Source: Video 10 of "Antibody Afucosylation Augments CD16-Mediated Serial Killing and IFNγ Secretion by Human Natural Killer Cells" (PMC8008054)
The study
The authors compare an IgG1 anti-CD20 antibody with its afucosylated version (anti-CD20-AF), which binds the NK cell Fc receptor CD16 with higher affinity. They film primary human NK cells with antibody-coated (opsonised) B-cell-line targets and follow individual cell-cell interactions.

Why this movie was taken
It belongs to the experiments with TAPI-0 (5 µM), an inhibitor of the metalloproteinase ADAM17, used to block shedding of CD16 from the NK cell surface. The targets are 721.221 cells coated with anti-CD20-AF, mixed at one NK cell to three targets in fibronectin-coated microwells. NK cells (Calcein Red-Orange) are shown in blue, live targets (Calcein Green) in green, and dead cells (To-Pro-3) in red, over brightfield. Single cropped panel labelled +TAPI-0; confocal microscope, 20x objective, one image every 3 min; printed clock in h:min, 00:00 to 03:42. No scale bar is given for this movie.

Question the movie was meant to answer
With ADAM17 inhibited, how do an NK cell and opsonised target cells interact over time, and what becomes of each?

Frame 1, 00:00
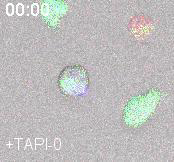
Natural killer cells kill antibody-coated cells through CD16, which binds the Fc part of anti-CD20 on the B-cell line; removing fucose from the antibody tightens that grip. In NK cells generally, CD16 engagement builds an immune synapse, through which perforin and granzymes reach the target. Activation also switches on ADAM17, which clips CD16 from the surface, and other work finds that this loss helps the NK cell let go (PMC6122987). TAPI-0 blocks the clipping, so the movie asks whether the NK cell still kills, still detaches, and what then happens to both partners.

At the start, one NK cell already appears to be in contact with a target: Calcein Red-Orange sits at one edge of a rounded cell body and overlaps its Calcein Green, probably because the NK cell lies partly over or under it. A synapse is plausible, but this frame cannot show CD16 binding or granule release. The target is free of obvious To-Pro-3, yet it is already round and holds clearly less calcein than the free targets, even away from the NK cell. Contact, and perhaps injury, may therefore predate filming, though rounding and focus could add to the difference. Two other targets keep bright Calcein Green and drawn-out, polarised shapes, as live, adherent cells can. A fourth cell, away from the NK cell, has taken up To-Pro-3 while keeping some calcein; its membrane failed before filming began, from an unknown cause.

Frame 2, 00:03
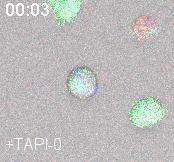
The NK cell holds on to its target, and the target's membrane is still intact: Calcein Red-Orange remains at the same edge of the pair and overlaps Calcein Green, with no clear To-Pro-3 inside. The pair also moves together, though part of that is probably field drift, since the dead cell shifts the same way. If lytic granules have been released, they have not yet made the target detectably permeable. Three minutes is too short to say whether TAPI-0 is prolonging the contact.

The clearest change is in the free target nearest the pair, which pulls in its drawn-out end and becomes almost round while keeping its calcein. With no NK cell touching it, this is probably ordinary actomyosin-driven retraction in a motile B-lineage cell, rather than injury. The already dead cell now shows To-Pro-3 more evenly and less calcein, consistent with dye leaking through its failed membrane, although noise makes the difference uncertain.

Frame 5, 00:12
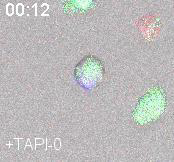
The NK cell keeps its grip on the same target but shifts position around it. Calcein Red-Orange first bulges out from the flank as a distinct body, confirming two partners that had largely overlapped, and within the next 3 min it lies as a cap around the target's lower edge. Either the NK cell crawls over the opsonised surface, forming new CD16-antibody bonds as old ones break, or the loosely anchored pair rolls as a unit; these images cannot separate the two. Attachment is therefore firm, yet not fixed in place.

The target stays round and keeps its Calcein Green without clear To-Pro-3, so at least 12 min of contact has not visibly permeabilised it. That is still too short to credit TAPI-0 with prolonging attachment.

The nearest free target elongates again while retaining calcein, which supports reading its earlier rounding as part of normal motility. The dead cell does not measurably change.

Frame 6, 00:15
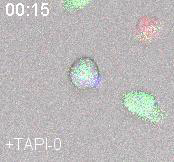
The NK cell keeps moving around the target without letting go: within 3 min its Calcein Red-Orange shifts from the lower flank to the side facing the free target, while overlap with the target's calcein stays broad. The contact is therefore being remodelled, by NK crawling or by rolling of the pair. Such mobility suggests that individual bonds, probably CD16-antibody and integrin bonds, can still turn over without ADAM17 clipping, although neither is visible here.

The engaged target's Calcein Green looks patchier and somewhat weaker. This could be early dye loss, but NK overlap and noise could also produce it, and there is no convincing To-Pro-3 uptake, so killing is not yet shown.

The free target swings its long axis around, with a broad end toward the pair and a narrower tail behind, the polarity of a crawling lymphoid cell. Its advance may bring it within the NK cell's reach, but one step does not show attraction.

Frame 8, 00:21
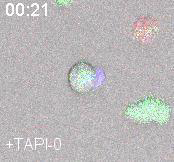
The NK cell stays attached but rearranges its contact: it first bulges out from the target's flank as a compact body, then within 3 min flattens into a crescent along the side of the target. Spreading like this is probably driven by actin and adhesion bonds and would widen the synapse, although a turn of the pair that shows the contact more edge-on could look similar.

The engaged target's Calcein Green is now fainter and patchy, while the free target stays bright, so general bleaching is unlikely. With much of the NK cell now lying beside the target, overlap explains less of the dimming. Early membrane leakage, perhaps through perforin pores, is possible, but so is a focus change in a rounded cell. Without clear To-Pro-3 uptake, death is not yet established.

The free target reorients twice and gets no closer to the pair, so its earlier apparent advance was not sustained and gives no sign of attraction.

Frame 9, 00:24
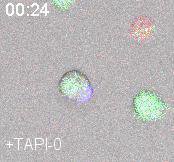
The NK cell keeps its grip while the pair travels together, moving further than the dead cell does, so field drift cannot account for all of it. Calcein Red-Orange stays as a crescent pressed against the target but swings lower on the flank, as it would if the NK cell crawled over the target or the pair turned. The NK cell could be dragging its target, or the weakly anchored pair may simply be displaced; the NK cell does not clearly lead the movement.

The target's Calcein Green is now more even and slightly stronger. Leaked dye would not return, so the dimming at 00:15-00:21 was more likely due to focus or overlap than early perforin damage. With no clear To-Pro-3 uptake, the target's membrane still appears intact after 24 min of contact.

The free target shortens into a rounded body with a small tail pointing away from the pair, another turn of its motility cycle, and remains untouched by the NK cell.

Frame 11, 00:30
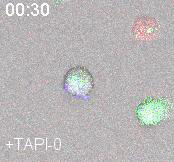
The NK cell slides or rolls around the target again without releasing it, and now seems to spread across more of its surface. Calcein Red-Orange stays on the flank facing the free target until 00:27. By 00:30 it overlaps the target's lower half, with thin edges showing at two separate points on the rim. One NK cell spread partly under or over the target would look like this, and so would the same contact turned to face the objective. Half an hour of attachment fits a strong CD16-antibody grip, but without an untreated pair it cannot be credited to TAPI-0.

The target remains round, retains Calcein Green and shows no clear To-Pro-3, so this long contact has not yet produced detectable membrane failure.

The free target rounds up, then elongates again with its broad end toward the pair, continuing its motility cycle untouched. The dead cell keeps a steady To-Pro-3 level with a trace of calcein, as expected of a corpse whose membrane failed earlier.

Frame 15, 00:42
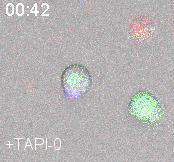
The NK cell draws its broad contact into a more compact one without letting go. At 00:33 its Calcein Red-Orange still stretches along the flank facing the free target, but by 00:36 it has gathered into a short body, which then shifts around the target's lower end. Actomyosin contraction, with the NK cell giving up part of its adhesive area, would explain this, though a turning pair could contribute. The remaining attachment is still strong enough to hold at 42 min.

The target's Calcein Green becomes fainter toward the rim, most clearly at 00:42, while the free target stays bright. Early dye loss is possible, but the target's previous dimming reversed, and its outline stays round without clear To-Pro-3. Membrane failure is therefore still not shown.

The free target continues to round up, elongate and turn, untouched, with its calcein as bright as at the start.

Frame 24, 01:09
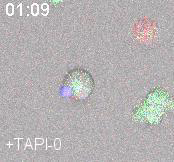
The NK cell keeps hold of its target past an hour, but on a smaller contact: it works round from the target's lower end onto the flank away from the free target, and from about 00:54 rounds up into a compact body bulging beyond the rim. It has probably withdrawn its spread edges by actomyosin contraction while a small, strong adhesive patch holds. That could be a step toward detachment, but no gap opens.

The target's Calcein Green shrinks to a weak central patch while the free target stays much brighter. This dimming has lasted longer than earlier dips, so slow leakage or loss of healthy cytoplasm is now more plausible. Faint To-Pro-3-like signal appears in the lower part at 01:06 and beside the NK cell at 01:09, perhaps the first dye entry, but it is close to the noise and does not yet prove death.

The free target pushes out lobes, rounds up and lobes again, untouched; its return to one rounded body argues against division.

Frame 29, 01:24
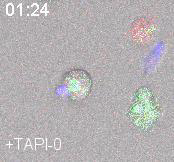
A second NK cell crawls into the scene, showing what an unanchored NK cell looks like beside one held at a synapse. From 01:12 it enters next to the dead cell, elongated, with a thin, dim front and a brighter, thicker rear, as expected of actin-driven crawling. It passes close to the dead cell without staying, then heads toward the free target, covering roughly one target diameter in 9 min. A gap still separates them at 01:24, so chemotaxis cannot be distinguished from chance.

The first NK cell stays small, round and fixed to the same flank, consistent with adhesion and synaptic signalling having halted its migration. Its target keeps a central Calcein Green patch, and the faint To-Pro-3-like signal has not built up, weakening my suggestion of dye entry at 01:06-01:09. Death remains unproven.

The free target changes behaviour: it throws out long lobes in several directions, briefly widening its footprint by about a third, then gathers into a compact, two-lobed body. Its calcein, steady for the first hour, now dims, and it stays about a quarter below its earlier level even after the cell gathers in, so spreading alone does not explain it. Dye leakage from a stressed cell is possible. The lobes begin while the second NK cell is still well away, so that cell did not start them.

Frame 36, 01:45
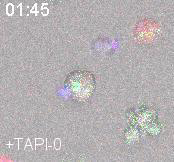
The free target now behaves like a dying cell rather than a crawling one. From 01:27 it breaks into rounded lobes that change in every frame, and by 01:45 its Calcein Green is only about a third of its first-hour level, too steep a fall to be bleaching, which was negligible during the first hour. In other NK assays, slowly killed targets lose calcein gradually and about half of them bleb (PMC2980494). No NK cell touches this target here, so an earlier hit, the antibody or another stress would have to be the cause, and recovery is still possible.

The first NK cell stays on the same flank at 1 h 45 min. Its target keeps its outline and a Calcein Green patch on the NK side, while a weak To-Pro-3-like signal begins to gather on the opposite side from about 01:33. Slow, partial dye entry would explain it, but it remains far below a corpse's signal.

The second NK cell turns away from the free target without touching it, so its earlier approach looks more like searching than sustained attraction. By 01:36 it has sent a broad, thin front in a new direction, with a strand trailing back toward the dead cell. Its path brings it closer to the pair, but a gap remains.

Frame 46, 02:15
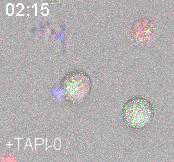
The free target draws its lobes back into one smooth body, probably through cortical actomyosin contraction. It still has trailing lobes at 02:00, is nearly round by 02:06 and stays round with a crisp rim to 02:15. It does not recover its Calcein Green, which stays at about a third of its first-hour level, and it no longer spreads or crawls. Rounding after blebbing and dye loss fits a cell in slow decline better than a pause in motility. Mitotic rounding would not explain the lost dye, and no division is visible. Without To-Pro-3 filling, its membrane still excludes most of the dye, so death is not proven.

The first NK cell remains a compact body on the same flank at 2 h 15 min, so even its reduced contact is very durable. Its target holds a Calcein Green patch on the NK side. On the far side, the weak To-Pro-3-like signal persists through the interval at roughly a third of the long-dead cell's level, while the round free target shows almost none. That favours limited dye entry, though not full membrane failure.

The second NK cell extends toward the pair around 02:00, then turns away and branches without touching. It is still searching, and its continued migration contrasts with the first cell's arrest.

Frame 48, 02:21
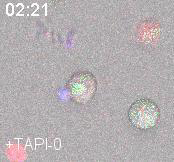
The first NK cell keeps its hold while its target's Calcein Green stands out as a more sharply bounded patch beside the contact, with only weaker signal elsewhere in the round outline. Calcein normally fills the cytosol, so this probably reflects dye retained in condensed cytoplasm or a membrane-bound compartment, with the rest depleted; confocal sectioning could contribute. The weak To-Pro-3-like signal on the opposite side persists without building further. Such a disordered interior suggests injury and perhaps slight leakiness, but not open membrane failure. The NK cell stays compact on the same flank at 2 h 21 min, its shift matched by the field drift of its neighbours.

The second NK cell gathers its bright body by 02:18, then narrows again, with faint beaded parts reaching out on the side away from the dead cell. That is the direction it has been travelling, so they are more likely leading protrusions than a tail. After drift, its body gains little ground and does not reach the pair.

The free target stays round with its reduced calcein, and does not divide. A separate, strongly To-Pro-3-positive dead cell comes further into view, moving more than the drift, but its cause of death is unknown.

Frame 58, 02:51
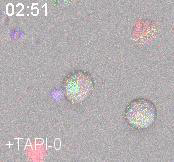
The first NK cell is still held at the target's flank at 2 h 51 min, but its contact appears to be narrowing. Until 02:36 it sits snugly against the target. At 02:42 it stretches outward, as a cell might when pulling on an adhesion, then rounds up by 02:45. By 02:51 it looks slightly smaller and nearly tangent to the target, with a hint of To-Pro-3 over its Calcein Red-Orange. Other work has reported more NK death when TAPI-0 blocks shedding, mostly in cells that fail to detach (PMC6122987), but one noisy frame establishes neither NK membrane failure nor detachment here.

The target keeps its Calcein Green patch beside the NK cell; it looks more diffuse at 02:36 but is distinct again afterwards, so that spread is probably noise. The weak To-Pro-3-like signal on the far side neither disappears nor climbs, suggesting a cell held in a partly damaged state.

The second NK cell crawls well away from the pair, its body following the faint processes ahead of it, which supports reading them as leading protrusions.

The free target remains round and undivided, but its Calcein Green has faded to a small remnant of its first-hour level, mostly through dye loss.

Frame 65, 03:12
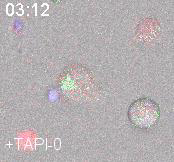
The engaged target now appears to be failing structurally, with the NK cell still attached after more than 3 h. It keeps a round outline until about 03:00, then its rim softens, and by 03:09-03:12 it is larger, ragged and poorly contrasted, its area up by about 30% since 03:00. Focus alone is unlikely, because the free target keeps a crisp rim. Swelling and cytoplasmic leakage would fit secondary necrosis after granzyme-driven apoptosis, or slow perforin injury, though neither molecule is visible. The weak To-Pro-3-like signal on the side away from the NK cell, level for about an hour, starts to climb from about 03:03 and is diffuse across the body at 03:12, as expected if the membrane is beginning to give way. The Calcein Green patch beside the NK cell survives the swelling, which again favours dye trapped in a sealed compartment.

The NK cell stays small and compact at the flank, its Calcein Red-Orange clear and without accumulating To-Pro-3, so the possible NK membrane failure at 02:51 is not supported. Its contact remains narrow, with no lasting gap.

The second NK cell keeps changing shape far from the pair. The free target stays round, undivided and untouched, but has now lost nearly all its Calcein Green without filling with To-Pro-3.

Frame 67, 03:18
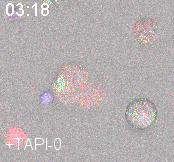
The engaged target has now lost its membrane barrier, making this the first convincing evidence of its death, after more than 3 h with the NK cell attached. To-Pro-3, which is kept out until the plasma membrane fails and then binds nucleic acid, climbs steeply from its earlier faint level. At 03:15 it is clearest in a lobe bulging from the side away from the NK cell, and by 03:18 it fills that lobe and most of the body, roughly matching the long-dead cell. The lobe is probably a necrotic blister where weakened cortex gave way. The Calcein Green patch remains beside the NK cell while dye entry spreads elsewhere, so its compartment is still closed to the leak. Slow granzyme-driven death is a likely cause, but the killing hit itself was never visible.

The NK cell stays round and calcein-bright without clear To-Pro-3, shifting along with the corpse and still touching it or nearly so. Target death has therefore not prompted prompt release, consistent with retained CD16, though untested here. The free target remains round and free of solid To-Pro-3, although its calcein is almost gone.

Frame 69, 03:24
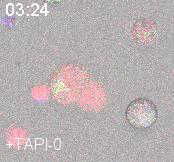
The NK cell itself now dies, still beside its target and within minutes of the target's own membrane failure. At 03:21 it is small, round and holds its Calcein Red-Orange. By 03:24 To-Pro-3 fills an enlarged body, with only a trace of Calcein Red-Orange at its border. Losing cytosolic dye as To-Pro-3 enters means its plasma membrane has ruptured, far more abruptly than the target's did. Other work links blocked CD16 shedding to prolonged attachment and NK death, mostly in cells that fail to detach, and found no direct effect of TAPI-0 on viability (PMC6122987). Sustained CD16 signalling or damage from its own cytotoxic molecules is therefore possible. The second NK cell is too far away for contact-dependent killing, but toxicity from imaging, or from TAPI-0 under these conditions, cannot be excluded.

The corpse's To-Pro-3 strengthens and its lobe swells into a rounder blister, while its Calcein Green patch persists beside the dead NK cell.

The free target remains round without solid To-Pro-3 filling, so this is not general membrane failure across the field, though its lost calcein means it is no healthy control. The NK cell never visibly detached before dying.

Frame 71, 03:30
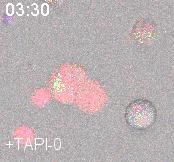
The NK cell's death is now complete. By 03:27 its remaining Calcein Red-Orange only tints one side of the To-Pro-3 signal, and by 03:30 To-Pro-3 dominates a compact round body, as expected once cytosolic dye escapes through a ruptured membrane; any small remnant would be hard to separate from compression. The dead NK cell slips slightly down the target's flank but stays touching or almost touching. A corpse cannot crawl, so this shift is passive, and any remaining hold must come from existing bonds.

The target corpse and its blister stain more strongly and evenly with To-Pro-3, suggesting that nucleic acid, perhaps RNA, has spread into the blister. Its Calcein Green patch narrows but persists.

A distant cell, probably the second NK cell, keeps Calcein Red-Orange, which argues weakly against uniform TAPI-0 or imaging toxicity. The free target stays round and crisp-rimmed and has lost its calcein. A weak To-Pro-3-like tint near its centre recurs from frame to frame, far below the corpses, so slow dye entry is possible but unproven.

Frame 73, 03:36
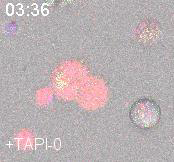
Both partners are now corpses that remain stuck together, so the target's death and then the NK cell's own have not separated them after more than 3.5 h. The dead NK cell still touches the target's flank and shifts roughly with its neighbours. With no living cytoskeleton to pull it free, unclipped CD16-antibody bonds could hold it, but so could integrins or sticky cell debris.

A small Calcein Red-Orange spot shows at the NK corpse's target-facing edge at 03:33 and 03:36. A sealed bleb or organelle could retain dye, though blocky compression makes its extent uncertain.

The target's body and blister are now almost uniformly To-Pro-3-positive. Its Calcein Green patch survives but fades into the To-Pro-3 signal, consistent with slow leakage from the compartment.

The distant calcein-bearing NK cell moves further than the drift, so it is probably still crawling. The free target stays round and crisp-rimmed, without solid To-Pro-3 filling.

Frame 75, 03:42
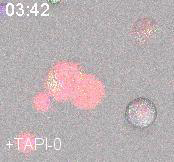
The two corpses stay stuck together to the end, though their junction is weak enough to shift. After drift, the dead NK cell slips a little further down the target's flank and still touches it by a narrow bridge. This sliding must be passive, with unclipped CD16-antibody bonds, integrins or debris as possible tethers. Its Calcein Red-Orange spot fades at 03:39 and is faint at 03:42, so little trapped dye remains.

The target and its blister remain filled with To-Pro-3. Its Calcein Green patch now lies nearer the rim and looks more diffuse, so the sealed remnant may be moving or leaking.

The distant NK cell moves toward the edge of view, only partly visible at 03:42 but with its calcein retained. The free target stays round and crisp-rimmed, but it has lost its calcein and keeps a weak central To-Pro-3-like signal. After its earlier blebbing it is probably dying slowly, although no NK cell touched it during the movie.

With ADAM17 inhibited, this NK cell held one target for over 3 h; the target's membrane failed, then its own, without visible detachment. That fits impaired release through retained CD16, but one pair without a matched control cannot prove it.

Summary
Natural killer (NK) cells grip anti-CD20-coated targets through CD16, kill through the synapse, and let go partly because ADAM17 clips CD16 (PMC6122987). Here TAPI-0 blocks ADAM17. One NK cell is already on a round target at 00:00, and that target already holds less Calcein Green than its free neighbours. The NK cell shifts and spreads around it until about 00:42, then from about 00:54 contracts into a compact body on one flank. The target's Calcein Green shrinks to a patch by about 01:09. A weak To-Pro-3-like signal appears on the side away from the NK cell from about 01:33 and stays low, while the outline holds until about 03:00. The target swells by 03:12, and clear To-Pro-3 entry follows at 03:15-03:18, with a large blister. The NK cell keeps its Calcein Red-Orange until 03:21; by 03:24 To-Pro-3 fills it. The corpses stay touching to 03:42. A second NK cell crawls through from 01:12 without touching either target and is at the edge of view, calcein retained, at the end. The free target, bright and motile for an hour, throws out lobes and blebs from 01:12, falls to about a third of its calcein by 01:45, rounds up by about 02:06 and has almost none by 03:00, but never fills with To-Pro-3.

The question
Partly answered. What became of this pair is clear: the NK cell stayed on one target for over 3 h (00:00, 00:24, 01:45, 03:12), the target's membrane failed openly at 03:15-03:18, the NK cell's failed by 03:24, and neither separated before 03:42. The contact was mobile at first, then small and fixed. The target declined slowly, losing calcein long before it ruptured.

The causes are not shown. Contact began before filming, so its full duration is unknown, and CD16, perforin and granzymes are invisible. The sequence fits killing followed by failed release because CD16 was retained. Other work found that TAPI-0 cut detachment from killed targets from 60% to 20% of NK cells and raised NK death after contact (PMC6122987). Companion movies show both sides: without TAPI-0, and with the ordinary antibody, an NK cell permeabilised its target and left within 15 frames (Video 11), but with TAPI-0 another NK cell moved through several targets (Video 12). Failed release is therefore not inevitable. TAPI-0 also inhibits other metalloproteinases, and one NK cell cannot show how often this happens.

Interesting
1. The NK cell ruptured within about 9 min of its target, after more than 3 h intact. Material spilling from the dying target, its own granule contents or exhaustive CD16 signalling could link the deaths. The order is certain; the link is a guess. Test: time both deaths in many pairs, with perforin-deficient NK cells or CD16 blocked after contact.

2. Calcein Green persisted in a patch after To-Pro-3 filled the rest of the target. A membrane-sealed compartment or resealed fragment could hold it. I am moderately sure, given noise and compression. Test: high-resolution 3D imaging with membrane and organelle dyes.

3. The free target, never touched in view, blebbed, lost its calcein, then sat round and crisp-rimmed, much as the engaged target did for hours before it ruptured. Its calcein was steady for the first hour, so bleaching cannot explain the fall. Slowly killed NK targets can lose calcein gradually with blebbing (PMC2980494), so an NK hit before filming is possible, as is death from antibody alone or stress. I am fairly sure it was injured and unsure why. Test: caspase reporters in opsonised targets without NK cells, with and without TAPI-0, filmed from mixing.

